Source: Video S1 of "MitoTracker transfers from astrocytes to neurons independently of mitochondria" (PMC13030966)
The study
The authors label the mitochondria of mouse astrocytes in two ways at once, with a genetically encoded fluorophore and with the dye MitoTracker, then image neurons given these astrocytes or their conditioned medium, to test how well MitoTracker reports mitochondrial transfer between cells.

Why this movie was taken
It is a live contact co-culture, with imaging begun just after astrocytes were added to primary mouse cortical neurons. Four panels: GFP-OMM (green, top left), outer-mitochondrial-membrane GFP expressed only in astrocytes (MitoTag x GFAP-cre mice); mito-mTagBFP2 (blue, top right), a mitochondrial matrix marker expressed in neurons; MitoTracker (magenta, bottom left; Red CMXRos according to the methods), loaded into astrocytes, which were then washed before being added; merge (bottom right). Live confocal imaging, 60x objective. Printed clock 0 to 31 min, 32 frames, so about 1 min apart. Scale bar 20 µm. No neuronal stress was applied.

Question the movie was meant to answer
Over about half an hour of co-culture, where does each of the two astrocyte labels appear relative to the neuronal mitochondria, and do the two labels behave alike or differently?

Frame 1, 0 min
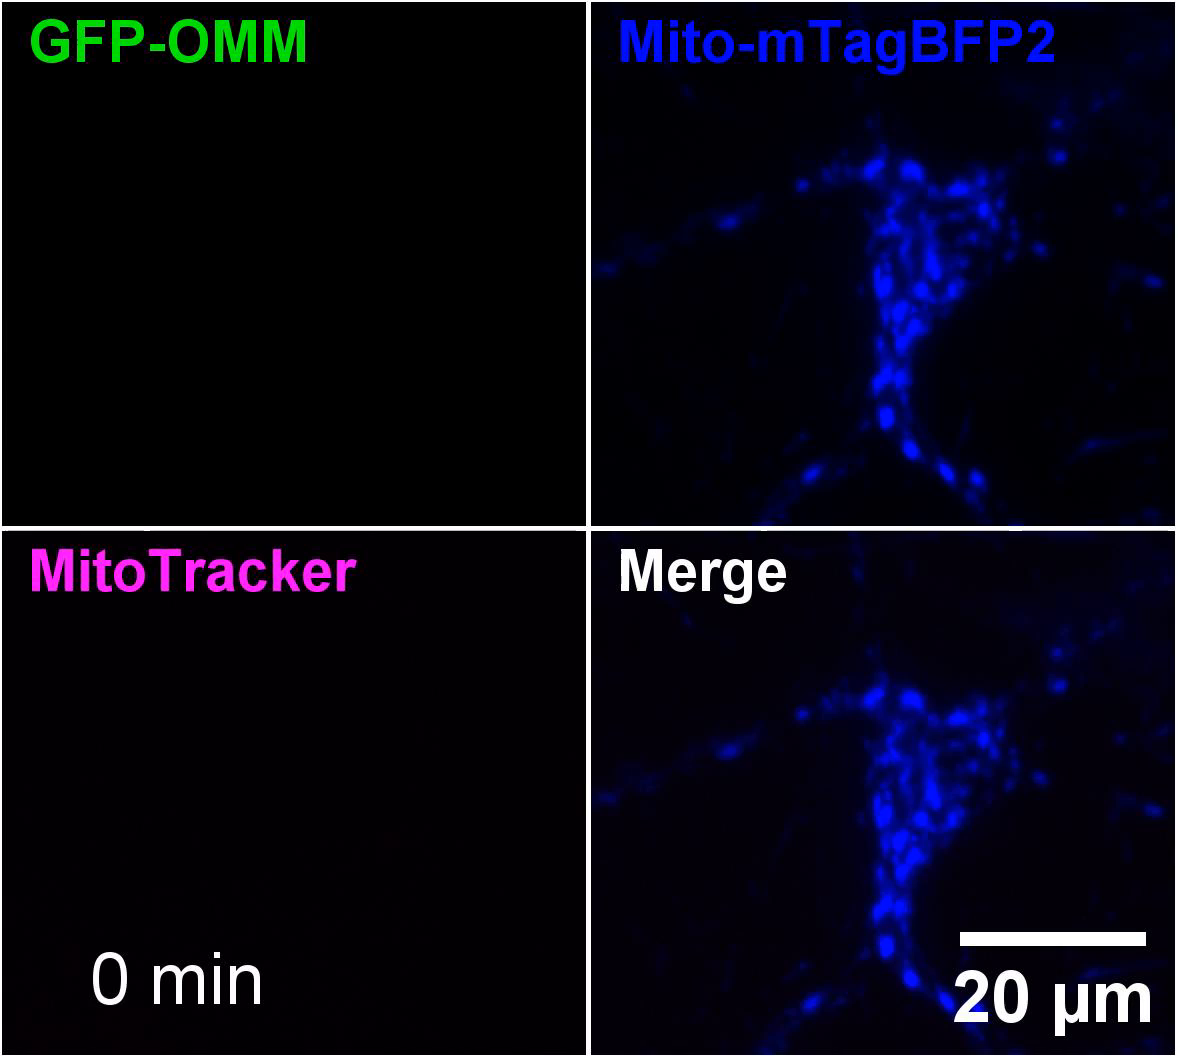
A cortical neuron rests in culture just after astrocytes were added, and no astrocyte label has visibly reached it. Its mito-mTagBFP2, held in the matrix, shows mitochondria crowding the cell body and a thick tapering process that forks, then spacing out as separate short organelles along thinner neurites. Such a distribution is typical of neurons, where motors carry mitochondria outward to supply ATP and buffer calcium far from the soma. The discrete organelles give no obvious sign of a stressed cell, although shape alone cannot prove health.

The two astrocyte labels are held by different means. GFP-OMM is a protein anchored in the outer membrane, so it should travel mainly with astrocyte mitochondria or pieces of them. MitoTracker Red CMXRos is a small lipophilic cation that membrane potential draws into the matrix, where its chloromethyl group can bind thiols; unbound dye may still escape and enter any other polarised mitochondrion. Whole-organelle transfer should therefore bring both labels together as puncta, whereas dye leakage should bring MitoTracker alone, onto the neuron's own mitochondria.

At 0 min both astrocyte channels are essentially dark, so no labelled astrocyte is detectable in this field and plane, and the neuron provides a clean baseline for either label.

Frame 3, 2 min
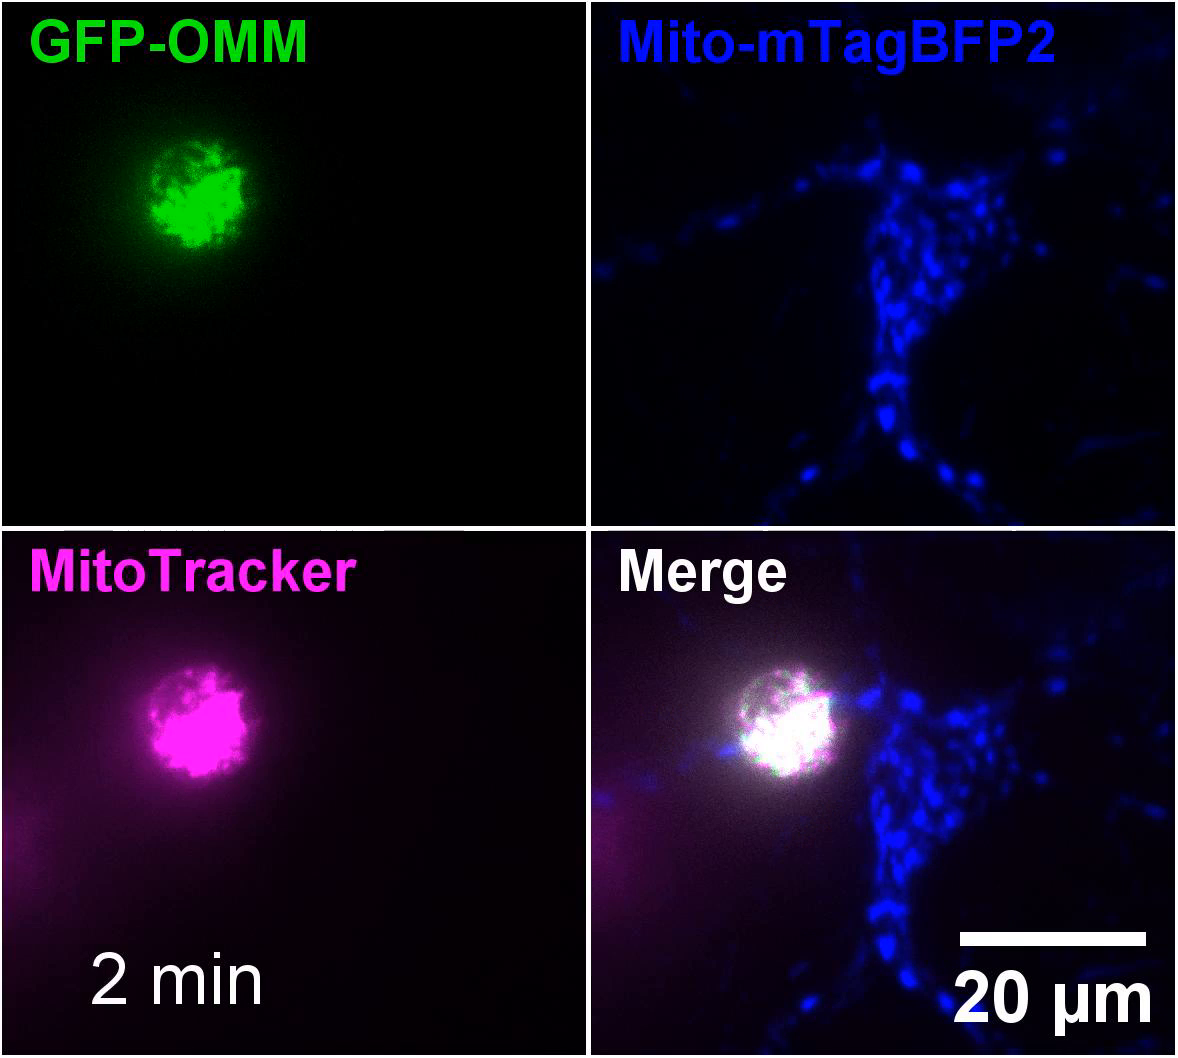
A suspended astrocyte has just settled beside the neuron: it is absent at 1 min and fully in view at 2 min, so it probably sank or drifted into the focal plane. It is still round, about 10 µm across, with no visible processes, as expected of a detached cell that has yet to spread. Its mitochondria pack densely to one side of a dimmer region, possibly the nucleus.

GFP-OMM and MitoTracker overlap closely inside it, so the dye is still concentrated in the astrocyte's own mitochondria and both labels start from one source. The astrocyte overlies the neurite a few micrometres from the soma, though overlap in projection does not prove membrane contact.

The neuron's mitochondria keep their arrangement and show neither label yet. A diffuse MitoTracker haze several micrometres beside the outer part of that neurite, without matching GFP-OMM, is probably a second astrocyte above focus; its blur cannot yet be read as released dye.

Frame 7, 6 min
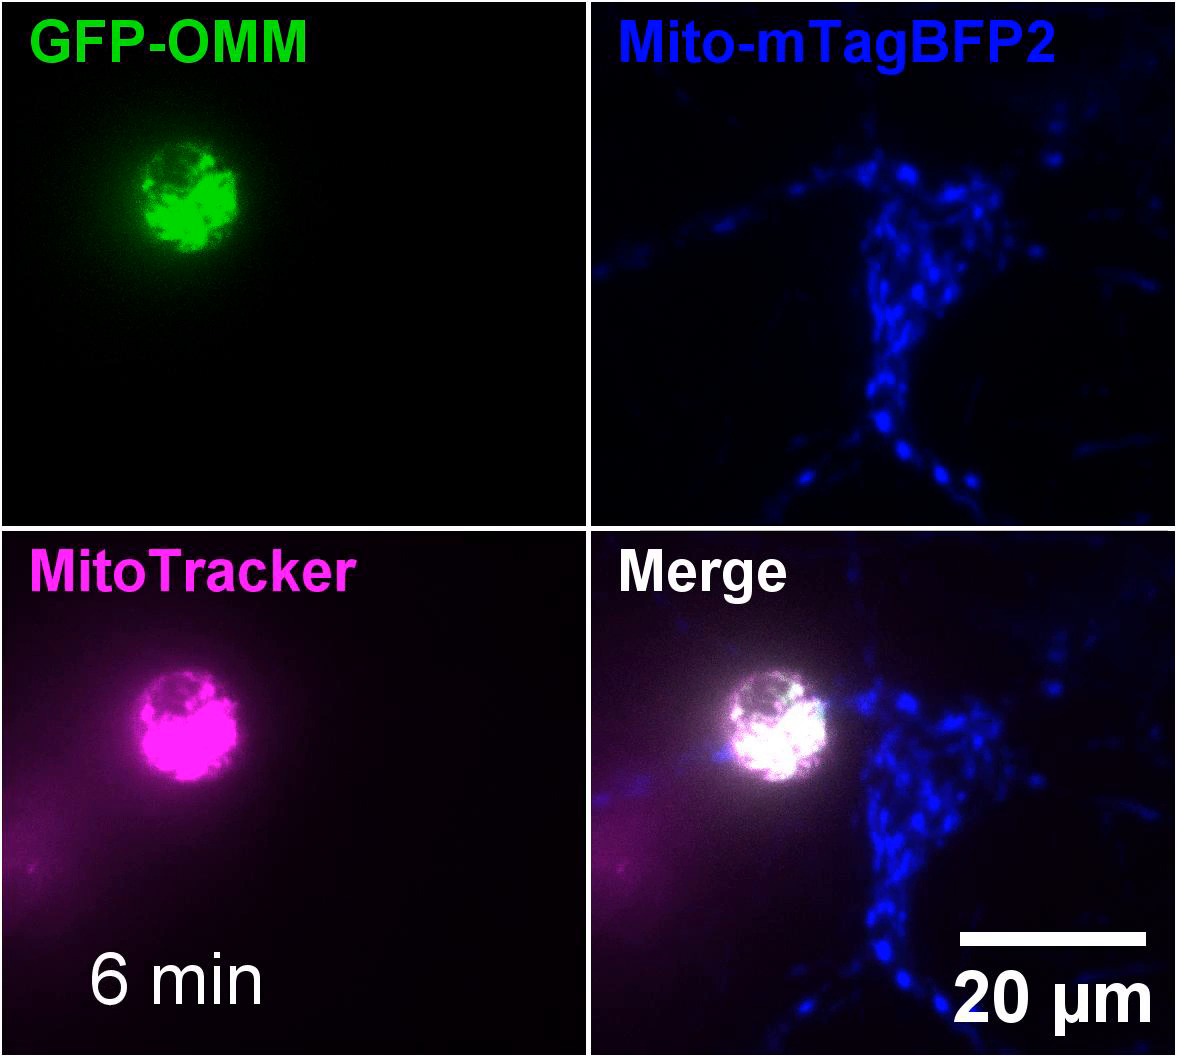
The astrocyte stays beside the neuron as a rounded cell, and neither label has visibly moved into the neuron. Its mitochondria remain packed around the dimmer, possibly nuclear region, with GFP-OMM and MitoTracker still overlapping. Its profile widens at 4 min and narrows again by 6 min, so this is probably a change in the optical slice through a loosely attached sphere, not spreading. Four minutes is short for the adhesion and actin remodelling that spreading needs.

The neuron's somatic mitochondria shift slightly while many in its processes hold position, and no MitoTracker pattern matches them. Any escaped dye is still below what this display can show.

The separate MitoTracker haze, several micrometres beside the neurite, gains fine texture from 4 min, so a second loaded cell is probably nearing focus; a small bright spot within it may belong to that cell or lie separately. The haze shows no visible GFP-OMM, perhaps because it is out of focus or expresses little reporter, so MitoTracker alone here does not demonstrate leakage.

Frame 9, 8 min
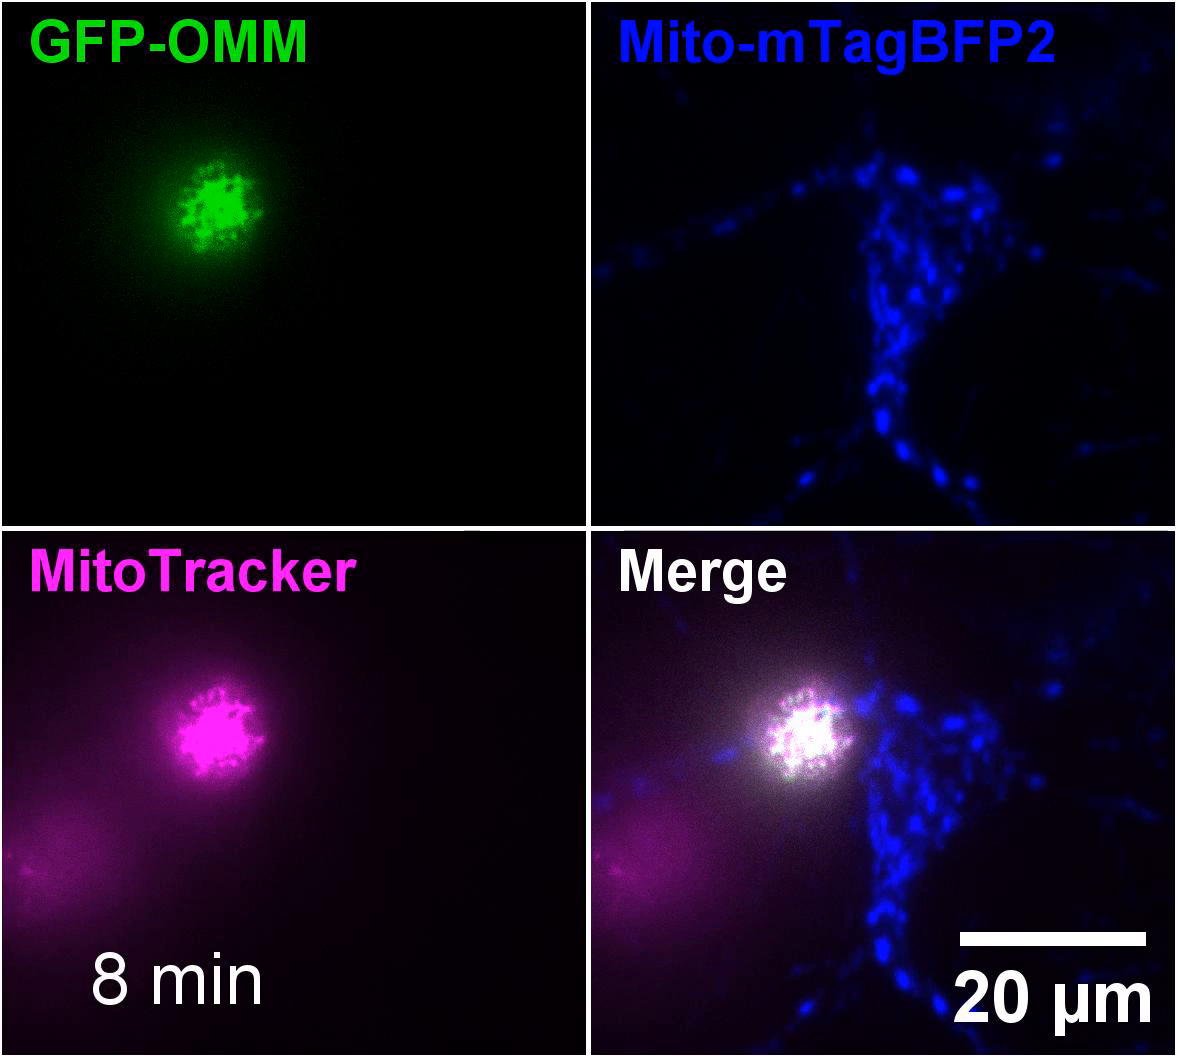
The astrocyte is still only loosely held: it shifts about 3 µm along the neurite toward the soma, mostly between 7 and 8 min, while the neuron stays in place. Its dim region disappears and its profile shrinks, leaving separate mitochondria visible at the rim. The round cell has therefore probably rolled or changed height, so that the optical slice cuts a smaller cap; crawling is unlikely without visible processes.

GFP-OMM and MitoTracker change together, so the astrocyte's mitochondria still carry both labels. It leaves no visible patch of either label where it had been, and the neuron's mitochondria, including those in the uncovered neurite, still match neither.

The separate MitoTracker haze becomes rounder and extends toward the neuron, probably a loaded cell above focus drifting in the same direction. Its bright spot barely moves, so that spot may be separate labelled material instead of part of the hazy cell.

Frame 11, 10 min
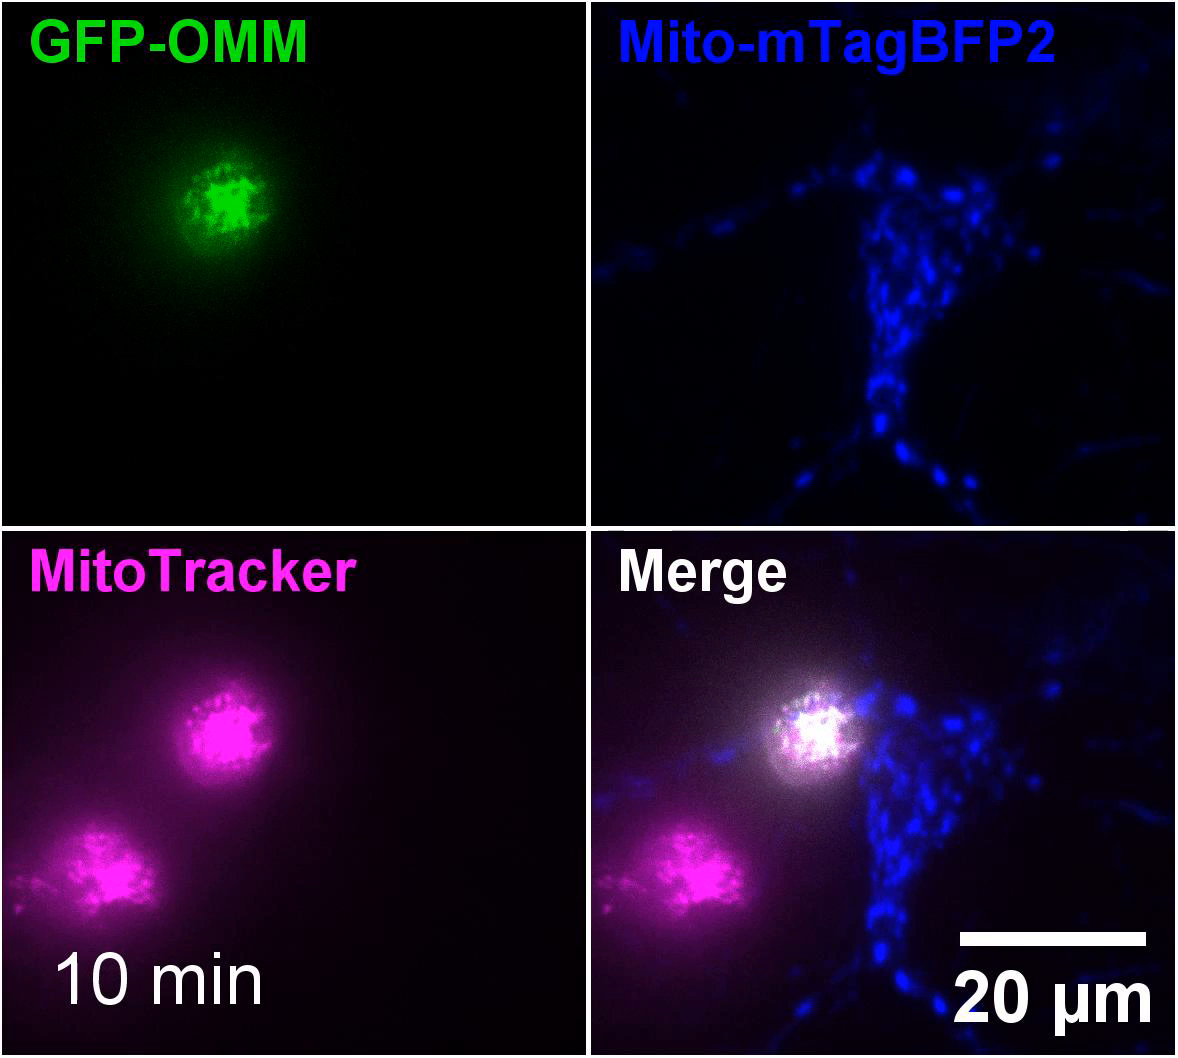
A second MitoTracker-loaded cell settles into focus between 9 and 10 min, about 10 µm beside the neurite, as its haze resolves into packed, granular mitochondria. It still shows no visible GFP-OMM, so defocus, which I offered earlier, no longer explains the absence. Probably it is an astrocyte that recombined or expresses the reporter poorly, or another glial cell from the preparation, since the dye loads any cell with polarised mitochondria. The two labels can therefore differ in the donor population before any transfer.

Beside this cell, the earlier bright spot becomes a small cluster of MitoTracker-only puncta with no visible mTagBFP2 match; they may belong to this cell or to separate debris.

The first astrocyte edges about 1 µm closer to the soma, still rounded. MitoTracker extends past its GFP-OMM at 9 min but largely realigns by 10 min, more consistent with movement between channel exposures than with dye escape. The neuron's mitochondria still show neither label.

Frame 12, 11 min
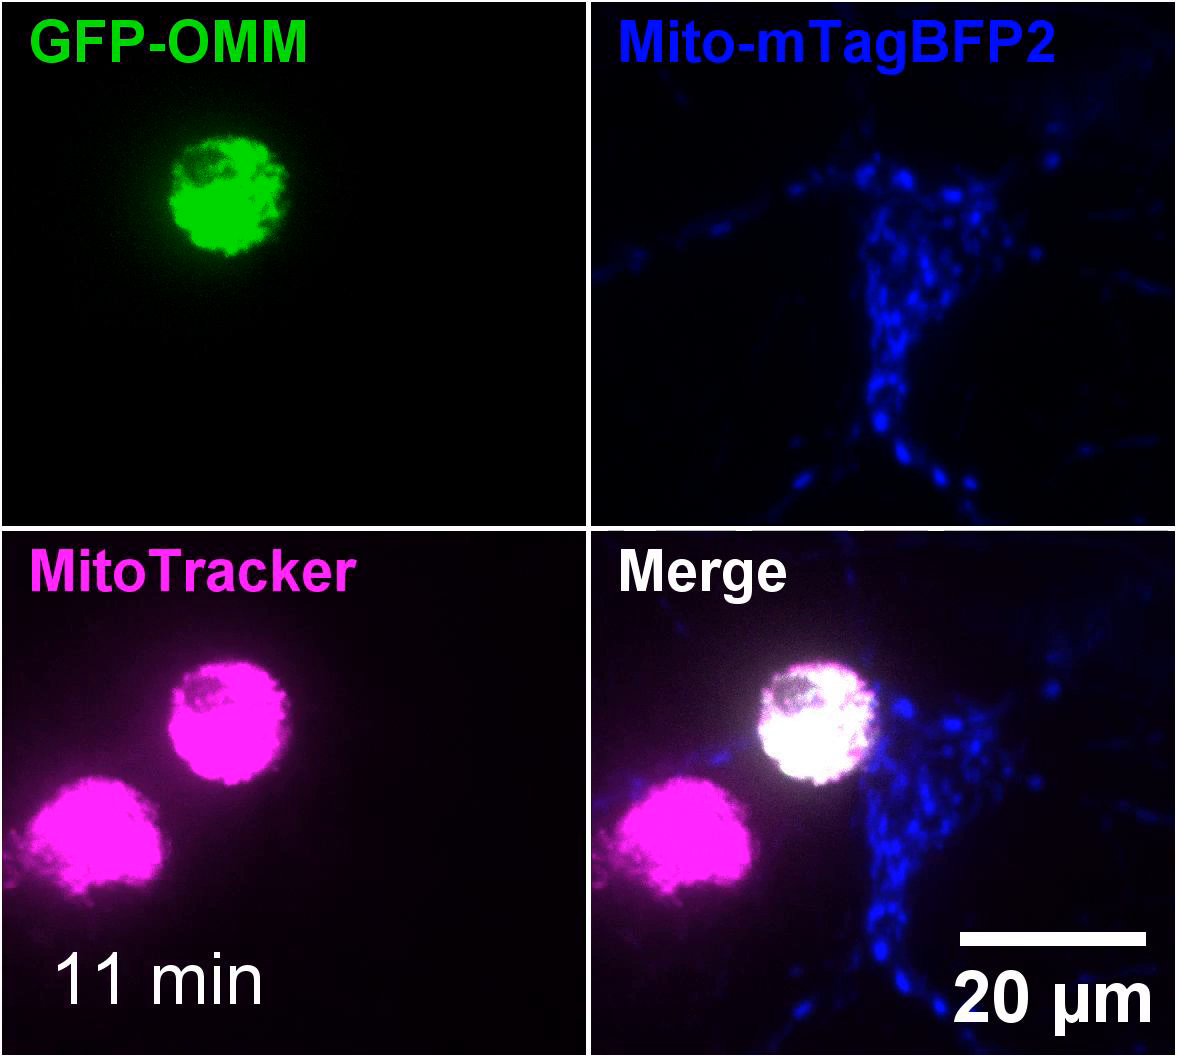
Both loaded cells are still rounded, and the imaging plane now cuts them nearer their widest part. Within a minute both profiles widen and brighten together, the first to about 12–13 µm, and its dim, possibly nuclear region returns. Such synchrony, with slight changes in the neuron's mitochondrial pattern, suggests settling or a small focus shift rather than spreading or new dye uptake.

The first astrocyte now meets the soma's edge in projection, so any transfer would have little distance to cross. Its GFP-OMM and MitoTracker still share an outline and dim region, apart from a thin MitoTracker fringe too slight to show escape. The neuron's somatic mitochondria match neither label. At most, a barely detectable MitoTracker spot lies on an mTagBFP2-marked organelle where the thick process forks, without GFP-OMM; at this level it needs to persist before it means dye uptake.

The second cell still lacks visible GFP-OMM even in this fuller section, strengthening the case for a donor without detectable reporter. Its centre shifts about 4 µm toward the neurite, and the MitoTracker-only puncta now adjoin its ragged margin, making them more likely part of this cell than separate debris.

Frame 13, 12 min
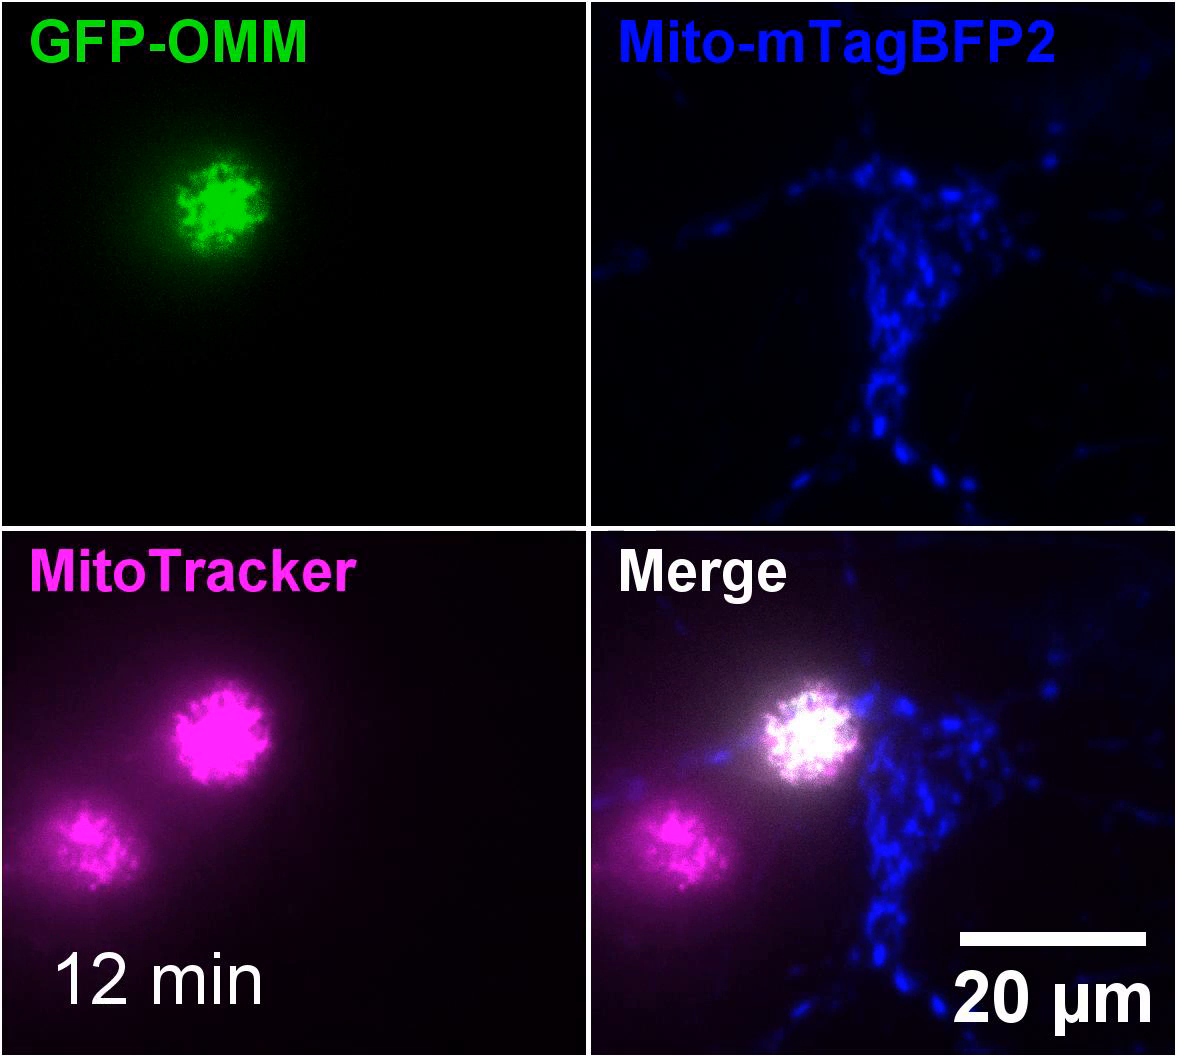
The imaging plane has slipped back toward the caps of both loaded cells, which remain round and unspread. In one minute the astrocyte's section narrows from about 12–13 to 10 µm and the second cell's from about 14 to 9 µm, while their centres move only about 1–2 µm. This reversal favours a focus shift over the settling I offered at 11 min. It also takes the astrocyte's edge off the soma, so that overlap was no evidence of lasting contact.

Both cells gain a wider halo, probably out-of-focus light from their bulk outside the plane. Around the astrocyte GFP-OMM shows it too, and a membrane-anchored protein should not spread like free dye, so the MitoTracker halo does not demonstrate leakage.

Within the astrocyte, both labels still mark the same granular mitochondria. The neuron's somatic mitochondria, including those at the soma edge now uncovered, show no matching pattern in either label. Just past the fork of the thick process, far from both loaded cells, another mTagBFP2-marked organelle carries a trace of MitoTracker at the limit of detection and no GFP-OMM, so a little dye may already be reaching the neuron.

